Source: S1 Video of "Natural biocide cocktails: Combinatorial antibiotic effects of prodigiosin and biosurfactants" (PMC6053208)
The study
The authors test how the red bacterial pigment prodigiosin and surface-active compounds, alone and mixed, act on the Gram-positive soil bacterium Corynebacterium glutamicum (ATCC 13032), using disk diffusion, liquid culture and single-cell cultivation.

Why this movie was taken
It is the live-imaging part, following bacteria in monolayer growth chambers of a microfluidic chip at 30°C. Four chambers are shown side by side, left to right: control (LB medium with 3% ethanol, the solvent); 1 µg/mL prodigiosin; 15 µg/mL N-myristoyltyrosine (a biosurfactant); both compounds together at these concentrations. No fluorescent marker is described; the image is greyscale transmitted light (it looks like phase contrast), with cells dark. Chambers were inoculated at 0 h and perfused with fresh LB for 3 h; medium with the compounds or ethanol was then flushed in for 15 min, after which flow was stopped. One image every 10 min; printed clock 00:00 to 20:30 h. Scale bar 10 µm.

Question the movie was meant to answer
How do single cells and the microcolonies they form grow and look over time under each condition?

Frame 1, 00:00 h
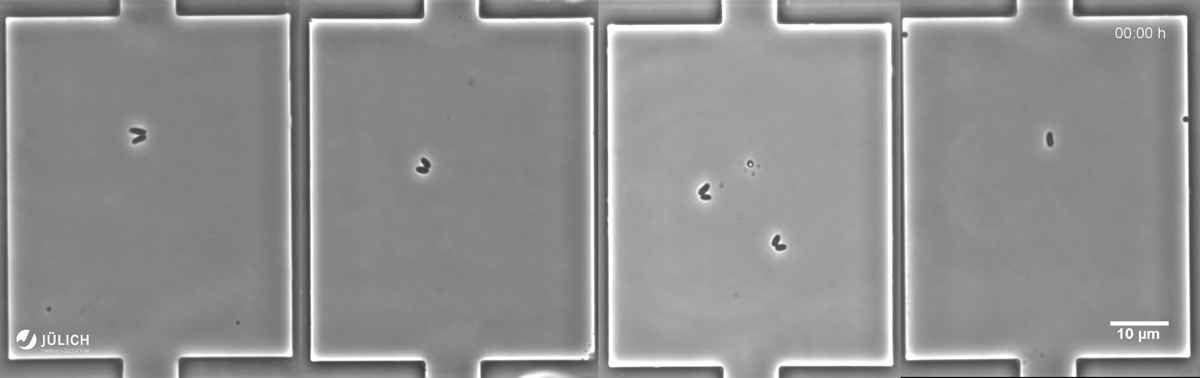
Each chamber holds one or a few founder cells of *Corynebacterium glutamicum*, a non-motile rod that should build a flat microcolony as its descendants stay together in the shallow space. From other work, its wall is layered: peptidoglycan, then arabinogalactan, then an outer membrane of mycolic acids. New wall is added at the poles, organised by DivIVA. At division, the outer wall tears unevenly and the daughters snap into a V, still joined at one side.

The experiment asks whether prodigiosin, a hydrophobic pigment thought to disturb membranes and ion gradients, stops growth, and whether N-myristoyltyrosine, an amphiphile, strengthens it, perhaps by loosening the mycolate layer or keeping the pigment dispersed.

By the protocol no compound has arrived yet, so all four chambers should show the same untreated physiology. The founders fit that: they are short, evenly dark rods, about 3 µm long in the control, so their cytoplasm appears dense and intact. The control and prodigiosin chambers each start from a V-shaped pair, the surfactant chamber from two such pairs, and the combination chamber from a single rod. The Vs record recent snapping divisions, though growth cannot be judged from one frame. Unequal founder numbers mean that later colonies must be compared by growth rate, not by size alone.

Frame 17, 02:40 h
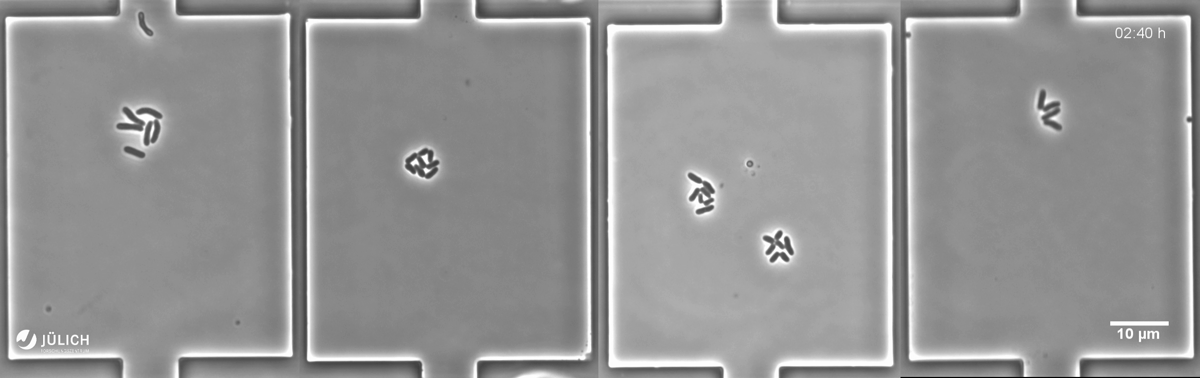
All four lineages are growing exponentially in fresh LB and, by the protocol, are still untreated, so this interval supplies the baseline growth for each chamber. The single rod in the combination chamber elongates, snaps into a V by 01:10 h, and its daughters fold side by side and divide again to four cells by 02:30 h, a division roughly every 70–80 minutes. The baselines already differ: dark cell area doubles in about 1.1 h in the control, 1.2 h in the combination, and 1.4–1.5 h in the prodigiosin and surfactant chambers.

Repeated V-snapping followed by continued elongation produces the angular, palisade-like clusters typical of corynebacteria. Daughters probably stay together through residual wall links, mycolate adhesion and shallow confinement.

The control's two cells become four by 00:30 h and about seven by 02:10 h. Between 02:30 and 02:40 h its cluster loosens, leaving six cells, while a bent rod appears in the adjoining channel. In the same ten minutes the combination's ring of four opens into a fan and moves about 4 µm toward its upper channel. Non-motile cells cannot do this themselves, so a flow disturbance probably moved both colonies and dislodged the bent rod.

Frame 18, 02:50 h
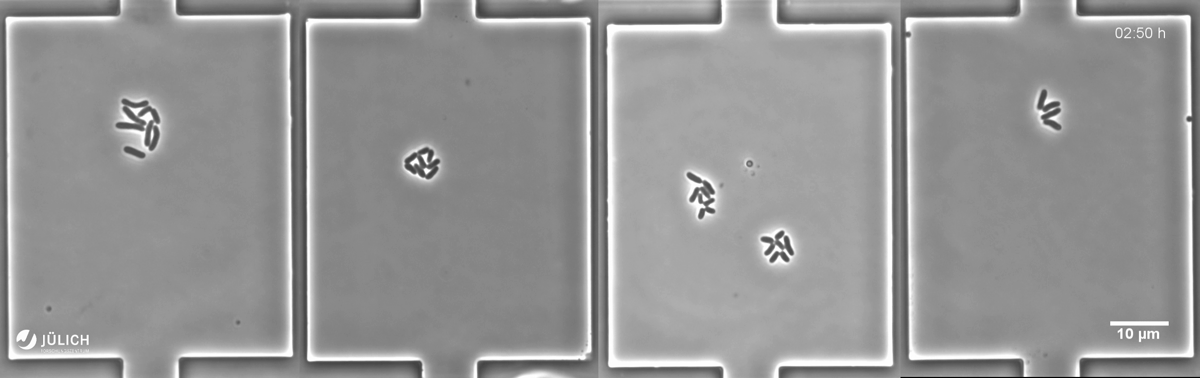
A control cell completes division by snapping. The curved rod at the colony's upper edge becomes two shorter rods meeting at a sharp angle, as expected when the outer wall tears on one side of a finished septum. Its septum was therefore probably already built at 02:40 h, so the abrupt change is the mechanical release of stored wall tension, not ten minutes of growth.

The bent rod has left the channel, and a similar one now lies against the colony, bringing it to eight cells. It is most likely the same cell. Because *C. glutamicum* is non-motile, a change in flow probably carried it back. This eases the earlier concern about undercounting control growth, though it does not prove the rod's ancestry.

In the surfactant chamber, the lowest cell of one colony also appears to snap into a V. The prodigiosin and combination colonies change little, which fits growth between divisions, since no compound is due until about 3 h.

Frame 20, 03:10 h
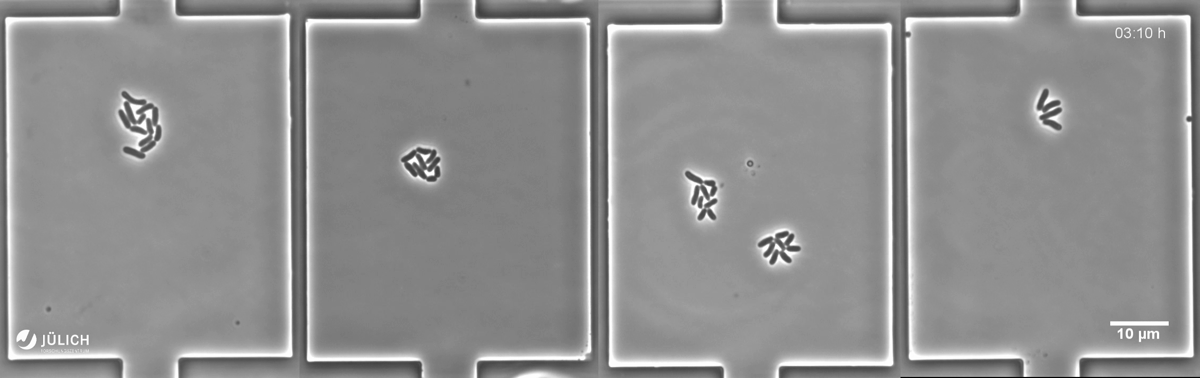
The switch to the compounds should now be under way, since the protocol flushes them in from about 3 h, yet growth and division continue in the surfactant chamber. Between 03:00 and 03:10 h, one long rod in each surfactant colony snaps into a V, bringing the colonies to about nine and eight cells. These septa were probably completed before exposure, so the snaps show that final wall separation still works, not that growth resists the surfactant.

The control colony also divides and rearranges: by 03:00 h several rods have become angled pairs, and their pivoting and elongation push neighbours into a tighter cluster of about twelve cells. Flow may have contributed to the movement.

The prodigiosin colony expands slightly, with a new V at its edge that brings it to about nine or ten cells, while the four combination cells lengthen a little without dividing. The control is therefore already ahead by area, about 1.8-fold over prodigiosin, before any compound can have acted for long. All cells stay dark and sharply outlined, so lysis is not visible, but membrane effects that leave cell density intact would not show here. It is too early to assign a treatment effect.

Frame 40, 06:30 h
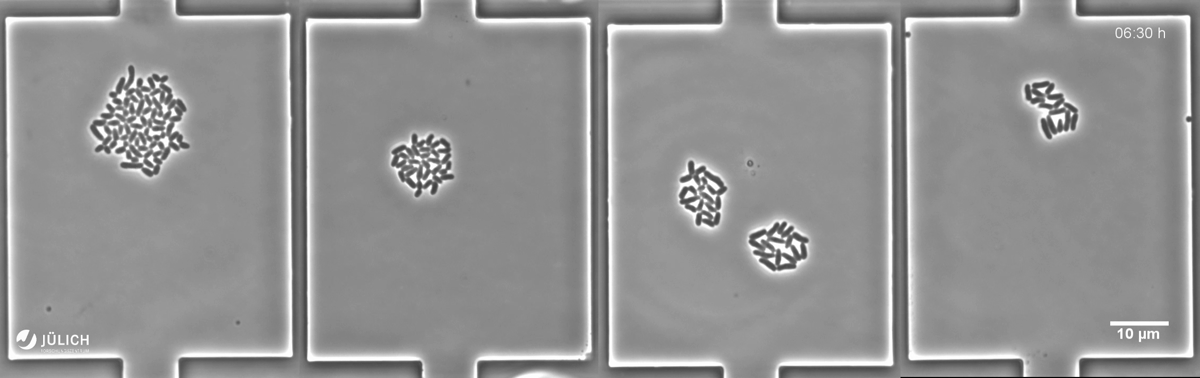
All four populations first keep growing after exposure, then slow together, the control included. By approximate counts since 03:10 h, the control rises from 12 to about 70 cells, prodigiosin from about 10 to 35, the two surfactant colonies from 17 to about 40, and the combination from four to 15–16. Until about 05:00 h the combination keeps the control's pace, both gaining about half in cell area per hour, with two nearly synchronous rounds of division. Prodigiosin gains about 35–45% and surfactant about 30%, though those two lineages were also slower before exposure.

Between about 05:10 and 06:30 h growth falters in every chamber. Control cell area grows only 10–15% per hour, and the combination and one surfactant colony almost stop. A shared cause is therefore likely, such as a nutrient shift after flow stopped, and the pause cannot be blamed on the compounds, although the treated colonies show it more strongly by outline.

Control and prodigiosin rods go on dividing as elongation slows, so their cells become shorter; already committed septa are probably being completed. Combination and surfactant rods stay long and undivided. Cells everywhere remain dark, so widespread lysis is not evident.

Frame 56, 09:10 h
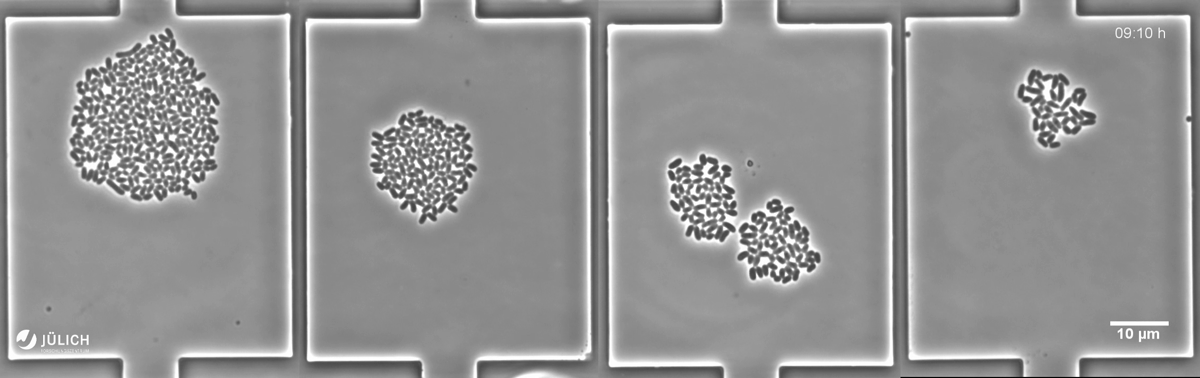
All four populations resume growth, which shows that the earlier halt was a pause shared by every chamber rather than an arrest by the compounds. From about 07:00 h the control again expands by 40–50% per hour, and prodigiosin matches it or briefly exceeds it, at 50–60% per hour. By area since 06:30 h, the control rises about 2.7-fold, prodigiosin 2.9-fold, the surfactant colonies 2.1-fold and the combination 1.9-fold. Prodigiosin alone therefore no longer holds growth back, whereas the surfactant and mixture still do, to similar degrees so far.

The combination's rods start snapping again about 07:00 h and increase from 15–16 to about 37 cells. Surfactant and combination rods, still long at 06:30 h, divide into stubby daughters, so number rises faster than colony area. The pause may reflect a switch to other nutrients after flow stopped. Treated cells may also be adapting, or the free compound may be falling as cells bind it.

Two long control rods at the colony edge are carried outward without visibly dividing or lengthening much, so individual non-growers arise even without compound. No lysis is evident anywhere.

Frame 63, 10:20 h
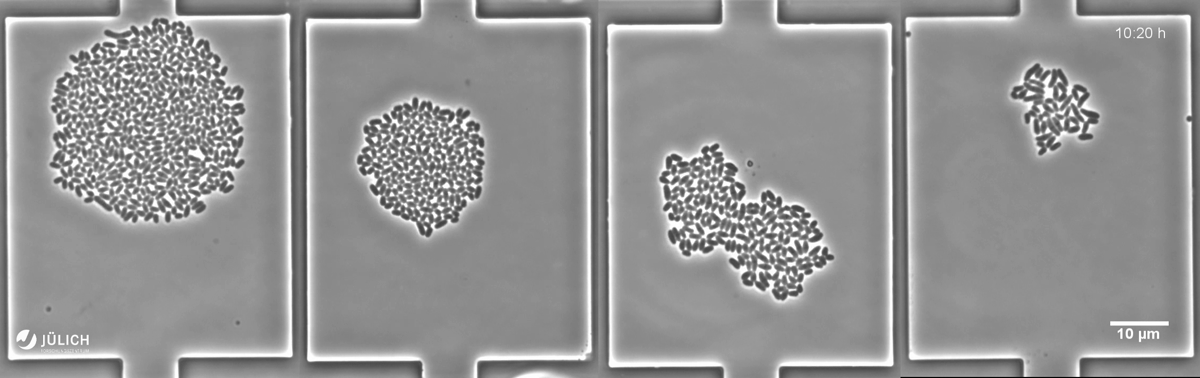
All four populations keep growing, and the combination is now clearly the slowest. Judged by the area they cover, the control expands by nearly 60% in 70 minutes, prodigiosin and the two surfactant colonies by about half, and the combination by only about 20%, a doubling time near 4.5 h. Surfactant-treated cells thus nearly match the control rate, which weakens the idea of lasting damage from this compound alone. The combination had been level with the surfactant colonies in fold increase until now, so the mixture's extra effect first appears here. The surfactant may help prodigiosin reach the membrane, though one small lineage cannot prove synergy.

The control's doubling time is about 1.8 h, so nutrient depletion is not visibly limiting it. Its interior cells still grow and divide, pushing neighbours outward; gaps between cells close and others open as the sheet rearranges.

The surfactant colonies touch at about 09:20 h and begin merging as growth closes the space between them. The two long control rods remain undivided at the edge, probably blocked in division or growing very slowly. No lysis is evident.

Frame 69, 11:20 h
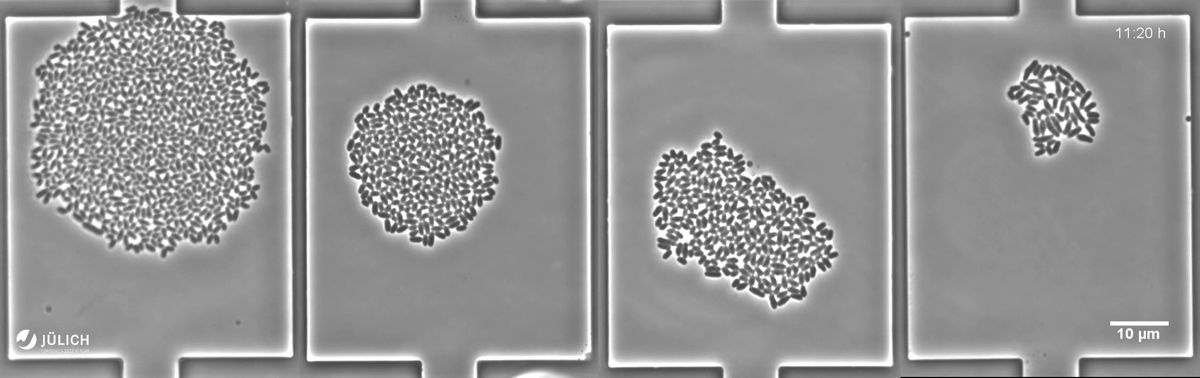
The control and prodigiosin colonies now expand at practically the same rate, and the combination falls further behind. By area over this hour, both gain about 45%, the merged surfactant colony about 30%, and the combination 17%. The surfactant's near-parity with the control has therefore slipped, though merging makes its area harder to judge because cells fill the notch between the two lineages.

Combination rods lengthen and a minority divide, bringing the colony from about 45 to just over 50 cells, so slow biomass growth and slow division still go together. Perhaps a partly depolarised membrane limits their energy supply. Slow growth in one small lineage still cannot prove synergy.

Control cells keep dividing throughout the sheet, and their growth pressure pushes the upper edge into the channel opening. Neighbouring cells move apart evenly in all directions at about 0.36 per hour, equal to a doubling time near 1.9 h, so growth is shared by the interior and not confined to the rim. One long rod at the lower edge is carried outward without dividing or clearly lengthening, consistent with a non-grower. Interior control cells look paler, but in crowded phase contrast this alone does not indicate lysis.

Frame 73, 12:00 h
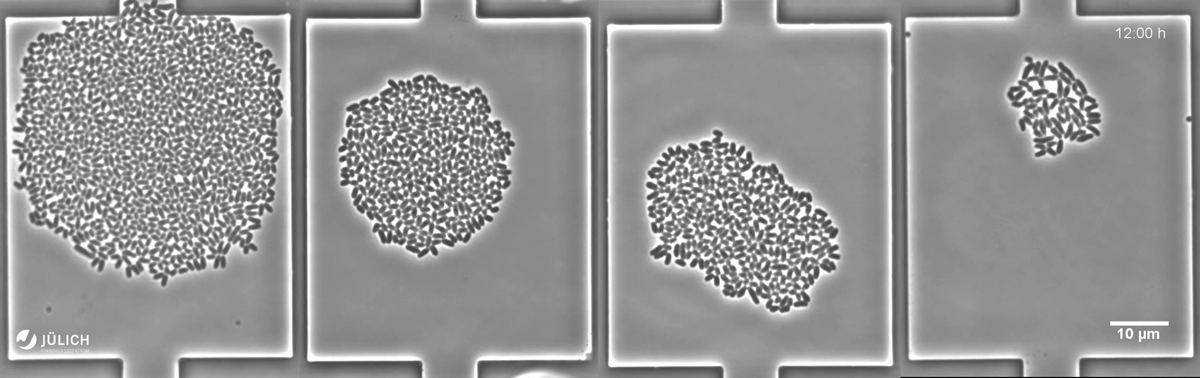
The control and prodigiosin colonies keep expanding at the same pace, while surfactant slows slightly and the combination continues at its low rate. By area over 40 minutes, the first two each gain 28–30%, the merged surfactant colony about 17%, and the combination about 11%, a doubling time near 4 h. Prodigiosin alone is therefore no longer limiting; cells may have adapted or diluted it among more membrane. Cells filling the notch between the surfactant lineages make that colony's rate less certain.

Combination rods shift around a widening gap and still divide, reaching about 60 cells, so they are slowed rather than arrested or lysed. The mixture may sustain membrane stress, but one lineage cannot prove synergy.

Control growth remains distributed through the sheet: V-shaped pairs mark recent divisions at the edge, while interior growth presses cells towards the side walls and further into the upper channel. The long edge rod still moves outward undivided, probably carried by its neighbours.

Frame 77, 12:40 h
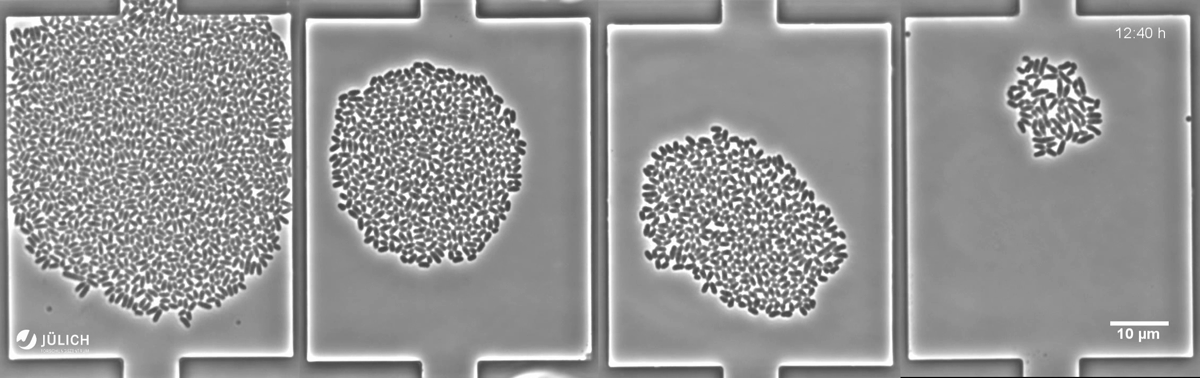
The control population has filled its chamber from side wall to side wall, so its growth is now redirected downward and into the upper channel. Its visible area rises by roughly a quarter, a doubling time near 2 h, but cells pushed into the channel go uncounted, making this a minimum. Interior cells form small parallel stacks as they press together, while the long edge rod is carried outward and turned, still undivided and no longer than before, so neighbours probably move it.

Prodigiosin cells match this pace, gaining just over a quarter in a round colony whose cells stay short and dark. The surfactant colony gains about 15%, partly by filling the notch between its two founding lineages.

Combination cells reorient and some appear to form new short, angled pairs, yet the colony outline hardly changes. Division without much biomass gain would fit completion of existing septa as energy or wall synthesis becomes limiting. The cells stay dark, favouring growth inhibition over lysis, but their viability remains unknown.

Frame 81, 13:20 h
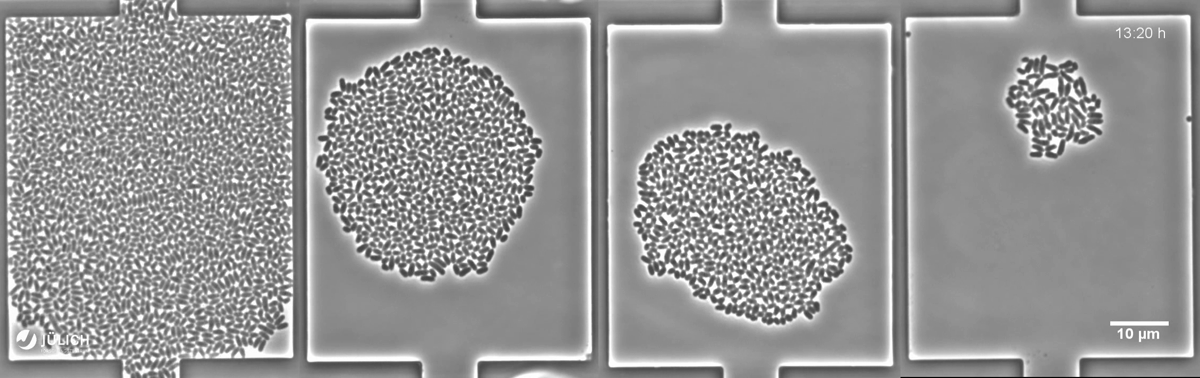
The control population has now nearly filled its chamber, so its visible area stops being a useful measure of growth. Its front reaches the floor, leaves only the lower corners open, and pushes cells into the lower channel as well as the upper one. The long rod remains undivided while short neighbours, some freshly paired, come to lie outside it, and the sheet encloses it. Crowding therefore has not stopped division around it. Cells left at the open corners stay dark while those inside the sheet look paler, supporting the optical explanation over lysis.

Prodigiosin-treated cells gain about 27% in area, a doubling time near 2 h, so any lasting inhibition by the pigment alone must be weak. The surfactant colony gains about 14%, with its notch still filling.

Combination cells shift slightly and gain only about 5% in area, approaching arrest, yet a few still divide and the colony passes 70 cells. Division now outruns biomass, so the cells become shorter. Sustained membrane stress that limits energy or wall synthesis is a plausible cause. Nutrient exhaustion is a less likely one with so few cells present.

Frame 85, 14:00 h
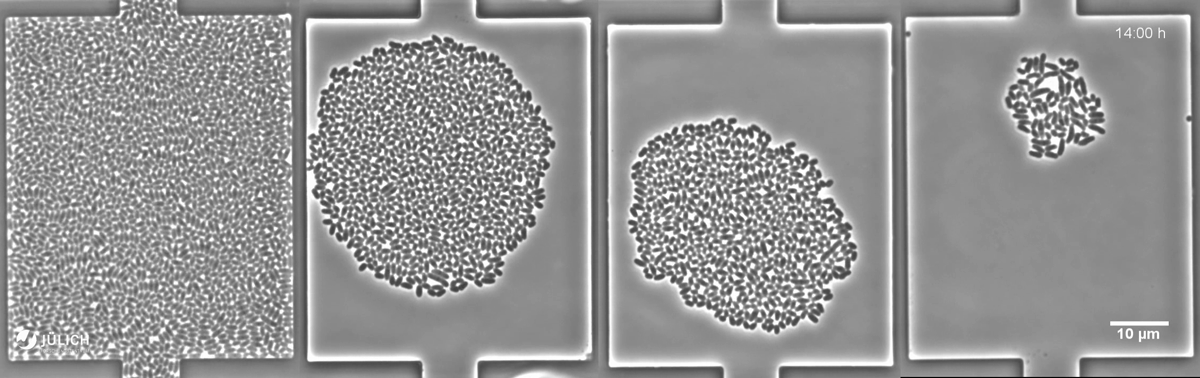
The control population has run out of open floor, so further growth can only pack cells more tightly or push them out through the channels. One lower corner fills by 13:30 h and the last by about 13:50 h. The gaps between cells then shrink, and rods near the side wall and floor line up in parallel stacks. Cells in the middle of the sheet drift toward whichever channel is nearer, at roughly 0.2–0.5 µm per 10 minutes, so growth continues and is exported, although its rate can no longer be read from area.

Prodigiosin-treated cells still grow and divide: their colony gains about 24% in area, a doubling time near 2.2 h, and reaches the side wall by about 13:50 h. At its lower edge, a rod gives way to a short angled pair by 13:50 h, while a bundle of long rods stays undivided. Any slowing is slight.

The surfactant colony gains about 15%, a doubling time near 3.3 h. Combination cells widen their outline by only about 4%, yet several split into shorter daughters, bringing the colony to nearly 80. They remain dark: biomass growth has almost ended, division has not, and lysis is not visible.

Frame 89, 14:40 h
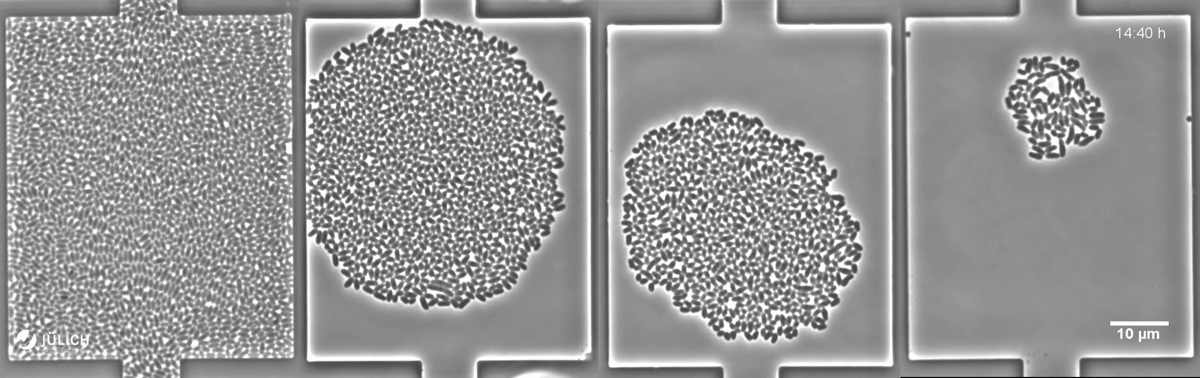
Prodigiosin-treated cells keep growing steadily: their colony again gains about 23% in area, a doubling time near 2.2 h. The side wall blocks expansion there, and the colony flattens along a lengthening contact while its free edges advance, reaching the chamber's upper border. Because the lower edge moves outward all along its length, growth is shared through the sheet, with interior cells pushing the rim. The bundle of long rods is carried along and lengthens somewhat without dividing, while short neighbours come to lie outside it, so these cells are probably blocked or delayed in division rather than driving the edge.

Surfactant-treated cells expand by about 15%, as before, and the notch between their founding lineages becomes shallower. Combination cells shift around their persistent gap and a few more divide, but the outline gains only about 2% and total dark cell area has stopped rising. The last divisions are therefore cutting existing biomass into smaller cells, without visible lysis.

Control cells stay tightly packed and keep drifting toward both channels, which fits continued growth under confinement.

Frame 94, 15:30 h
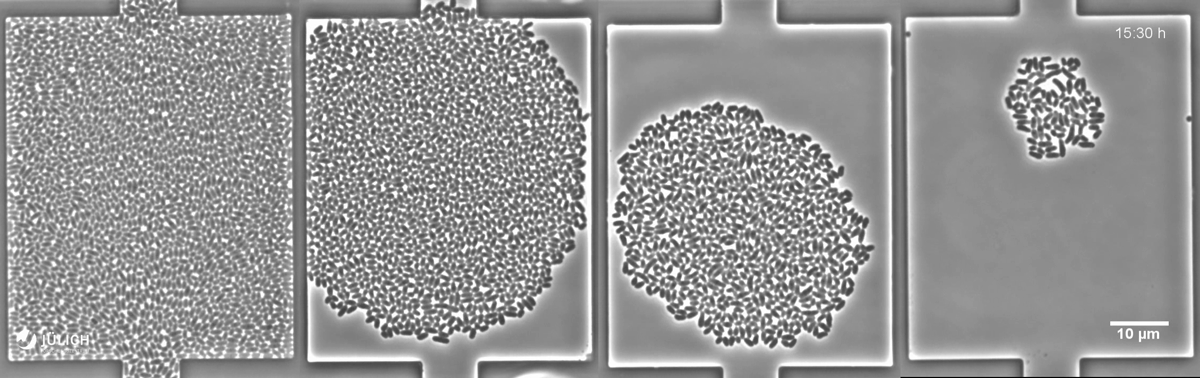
Prodigiosin-treated cells keep growing throughout their colony, which gains about 30% in visible area over 50 minutes. Its doubling time stays near 2.1 h, and this is a minimum rate because cells now enter the upper channel. The colony reaches the opposite side wall by about 15:30 h, so it is confined on both sides and growth pressure is increasingly directed into the channel and remaining corners.

The bundle of long rods near the lower edge comes apart: at 15:00 h two long rods lie loosely among short cells, and by 15:10–15:30 h at least one curved long rod remains undivided as the advancing rim of short cells leaves it inside the sheet. Its neighbours may have divided or been displaced, but this cell is still blocked or strongly delayed in division while growth continues around it. The control also contained such long rods, so the pigment need not be the cause.

Surfactant-treated cells gain about 13%, slower per hour than before. Combination cells reorient, with rods partly closing their central gap, but the outline stays fixed. Most cells are dark, while some interior ones look paler, perhaps because they are tilted: arrest without clear lysis. Packed control cells still drift toward both channels.

